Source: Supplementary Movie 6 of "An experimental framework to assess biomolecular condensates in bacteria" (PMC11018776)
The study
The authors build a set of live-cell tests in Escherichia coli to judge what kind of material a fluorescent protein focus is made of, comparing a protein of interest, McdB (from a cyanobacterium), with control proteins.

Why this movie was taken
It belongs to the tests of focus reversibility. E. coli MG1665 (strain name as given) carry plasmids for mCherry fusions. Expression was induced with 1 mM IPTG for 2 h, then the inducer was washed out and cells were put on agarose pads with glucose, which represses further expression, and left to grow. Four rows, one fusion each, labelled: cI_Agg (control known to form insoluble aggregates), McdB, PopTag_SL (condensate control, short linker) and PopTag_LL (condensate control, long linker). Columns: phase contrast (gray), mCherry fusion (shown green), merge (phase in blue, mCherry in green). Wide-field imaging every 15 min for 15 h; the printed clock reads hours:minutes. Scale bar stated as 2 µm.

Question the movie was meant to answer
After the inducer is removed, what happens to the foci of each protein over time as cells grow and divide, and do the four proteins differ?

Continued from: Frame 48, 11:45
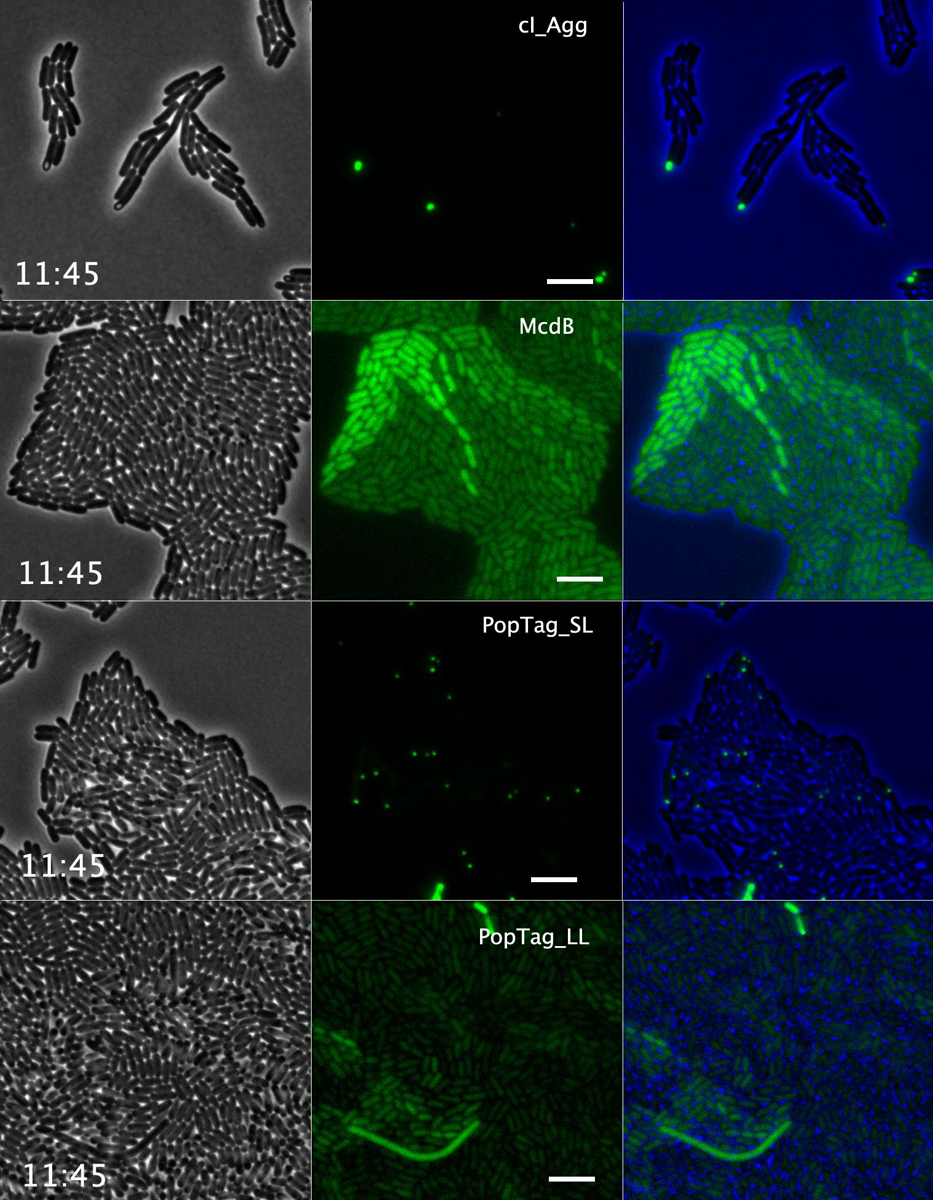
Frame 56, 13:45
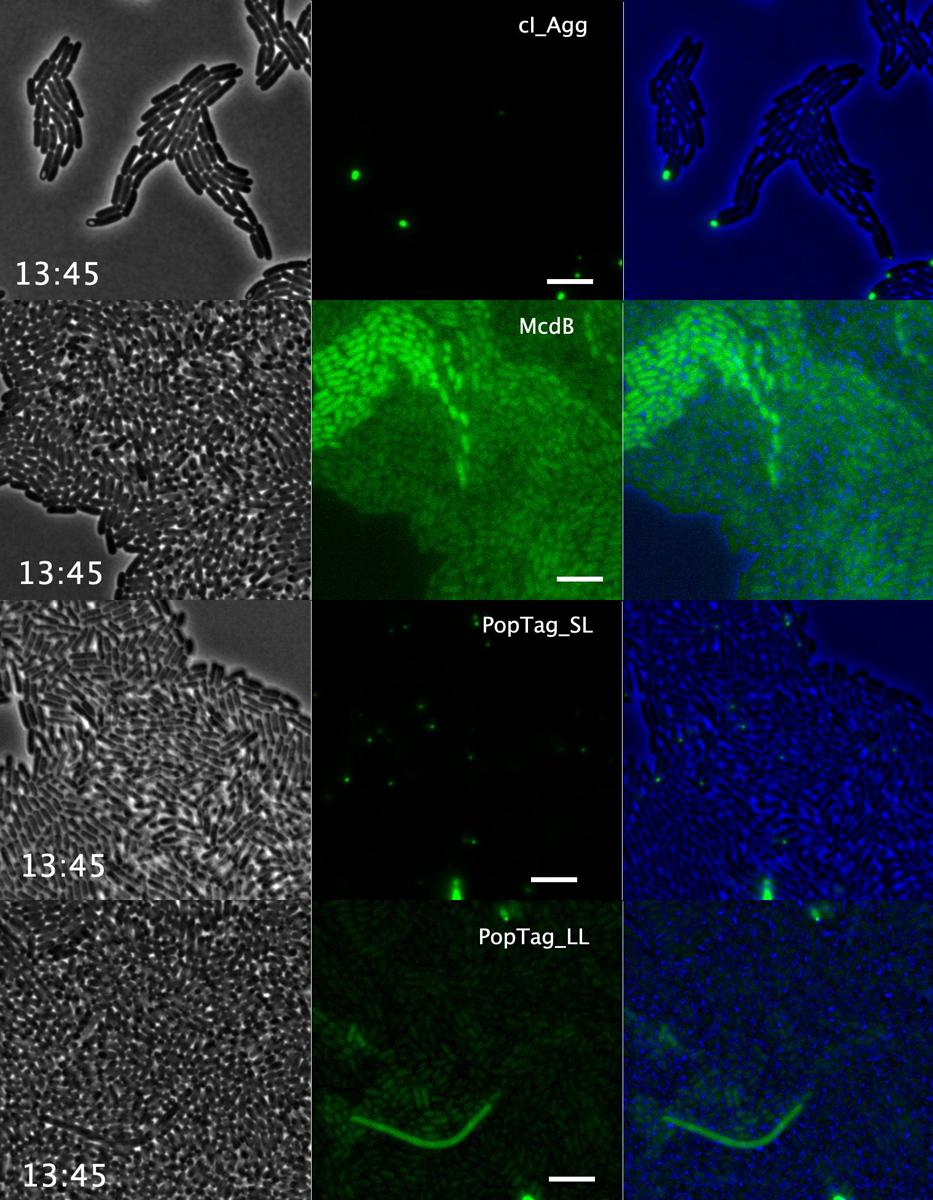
Crowding now seems to limit the system more than dilution does. McdB, PopTag_SL and PopTag_LL cells pack into overlapping layers and many look shorter, perhaps from slowing growth and nutrient depletion, or because cells are tilting upright. McdB stays diffuse: no clear focus returns even in the bright lineage, which stands out less from its relatives, partly because out-of-focus light from stacked cells blurs the signal.

PopTag_SL foci survive as its colony merges with neighbours. About twenty or more remain detectable across the field, some of them now from the neighbours, although they dim together and a few blur as cells lift out of focus or leave the view. A very bright cell at the field edge probably resets the display, so this dimming is not evidence of release. PopTag_LL's sheet remains dim and diffuse; its undivided filament also stays diffuse, while one end fades, probably as neighbours lift it out of focus.

cI_Agg aggregates still sit whole and intense at old poles. One aggregate-bearing cell is pushed outward from its splaying colony, while its relatives stay dark.

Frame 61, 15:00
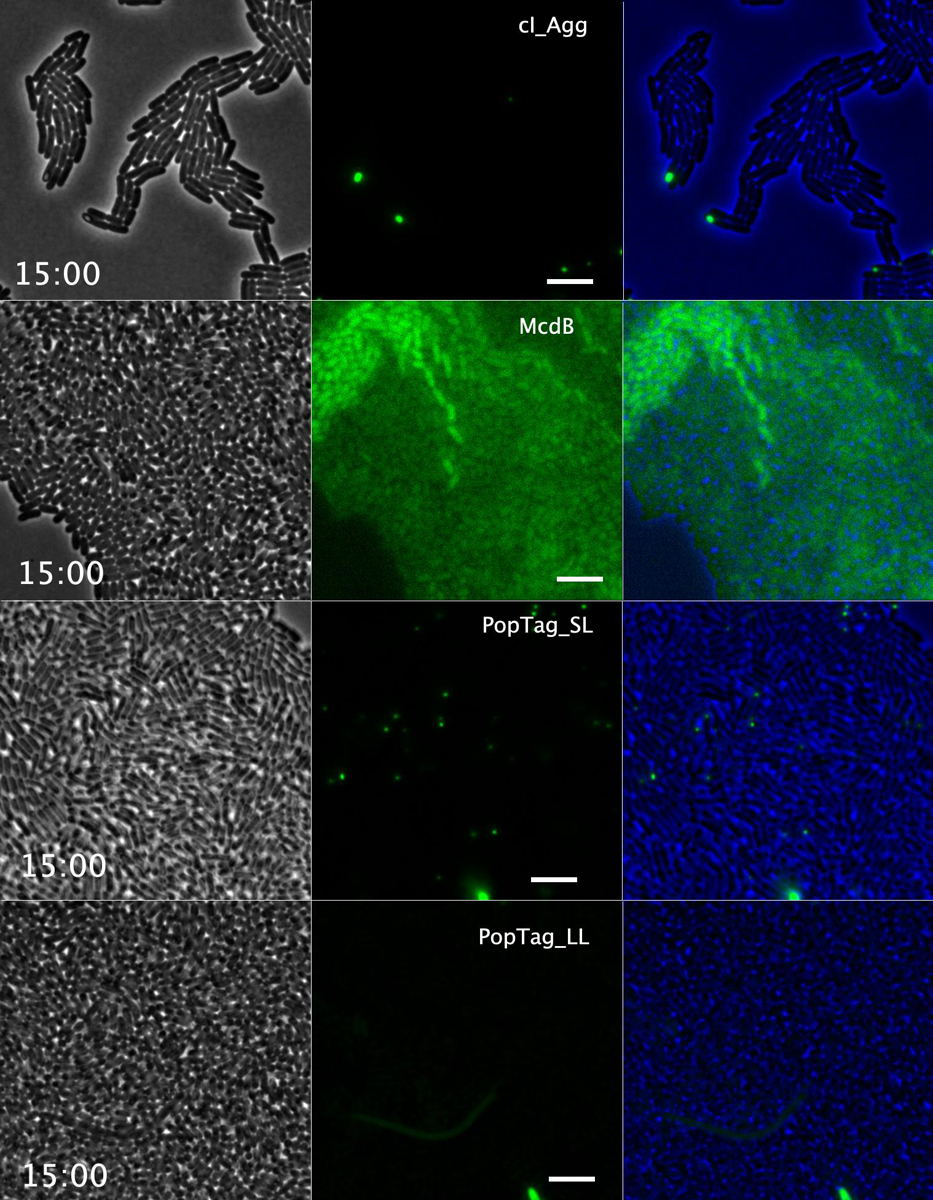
The four fusions end in distinct states, and little changes in how each protein is arranged. McdB stays diffuse as its crowded sheet closes over most of the remaining open agar; its bright lineage persists, with no focus clearly returning.

PopTag_SL foci keep their relative positions while the cytoplasm remains nearly dark. They brighten together about twofold between 14:00 and 14:30, as a display change would produce. PopTag_LL's sheet and its non-dividing filament fade together within about 30 minutes, keeping the same contrast to each other. That is too fast for growth-driven dilution, so rescaling to the very bright cell at the field edge is likelier than protein loss.

cI_Agg lineages still grow, and two intense aggregates stay whole at old poles beside dark relatives. Their brightness relative to each other has not changed since 00:00, and the third founder's two faint foci also survive, now in distant descendants. Even small aggregates have therefore outlasted growth. Overall, McdB and PopTag_LL largely lose their initial foci, whereas cI_Agg and PopTag_SL foci persist. PopTag_SL's additional foci distinguish it from simple aggregate inheritance, but persistence alone does not establish its material state.

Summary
Each E. coli cell holds its fusion as soluble protein, foci or both, while growth and division dilute the stock left after inducer removal. At 00:00, cI_Agg forms compact polar aggregates over a dark cytoplasm, McdB and PopTag_SL combine foci with cytoplasmic protein, and PopTag_LL is mostly soluble with modest polar enrichment. PopTag_LL evens out by 02:00. McdB's focus dissolves between 02:15 and 02:45 while the cytoplasm of its own cell brightens relative to its cousins. Both then stay largely diffuse, apart from small McdB puncta that come and go in the bright lineage (05:00 to 11:45) and a non-dividing pair of PopTag_LL cells that gains foci by 09:45. PopTag_SL's cytoplasm dims relative to its foci after 04:00 as these rise from about five to a dozen by 06:00 and just above twenty by 10:00, with many surviving to 15:00. cI_Agg cells first constrict by 03:00; each large aggregate passes whole to one old-pole descendant through 15:00, and even two faint foci persist. Each row's display appears rescaled frame by frame, so only comparisons within a frame are safe.

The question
Partly answered: the fusions do differ. McdB's focus and PopTag_LL's polar enrichment disappear as cells divide (00:00 versus 04:00), consistent with reversible assembly. cI_Agg aggregates persist and pass to one descendant (00:00 to 15:00), consistent with insolubility. PopTag_SL foci persist and multiply (04:00 to 11:45), so it behaves neither like dissolving McdB nor like simply inherited cI_Agg. The mechanism remains unproven: dilution cannot be measured with a display that rescales, molecular exchange was not tested, and one McdB founder is followed. cI_Agg also grows more slowly, doubling in roughly 3.5 to 4.5 h against about 2 h early on, so it is diluted less, and by 15:00 crowding and bright neighbours obscure PopTag_LL and McdB.

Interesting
1. PopTag_SL cells show more foci as their cytoplasm empties (04:00 to 10:00). Changing physiology may lower the saturation threshold, or small old foci may become visible. Confidence is moderate for the increase, low for the cause. Track foci with fixed scaling while blocking translation, and measure total protein per cell.

2. The McdB lineage that inherited the dissolving focus stays two to three times as bright as its relatives for hours (04:00 to 11:45), and small foci reappear mostly within it. Inherited protein diluted equally in all relatives would keep this ratio; heritable plasmid copy number or leaky expression could add to it. Confidence is high for the pattern, low for the cause. Block translation after dissolution, or add a constitutive second reporter, and follow the ratio with fixed scaling.

3. All cI_Agg founders divide late, including the cell with only two faint foci (03:00 to 04:30). The delay therefore may not depend on aggregate size; general expression stress or culture state could cause it. Confidence is moderate for the delay, low for the cause, given few cells. Time divisions against aggregate load in many cells, with uninduced and soluble cI controls on the same pad.

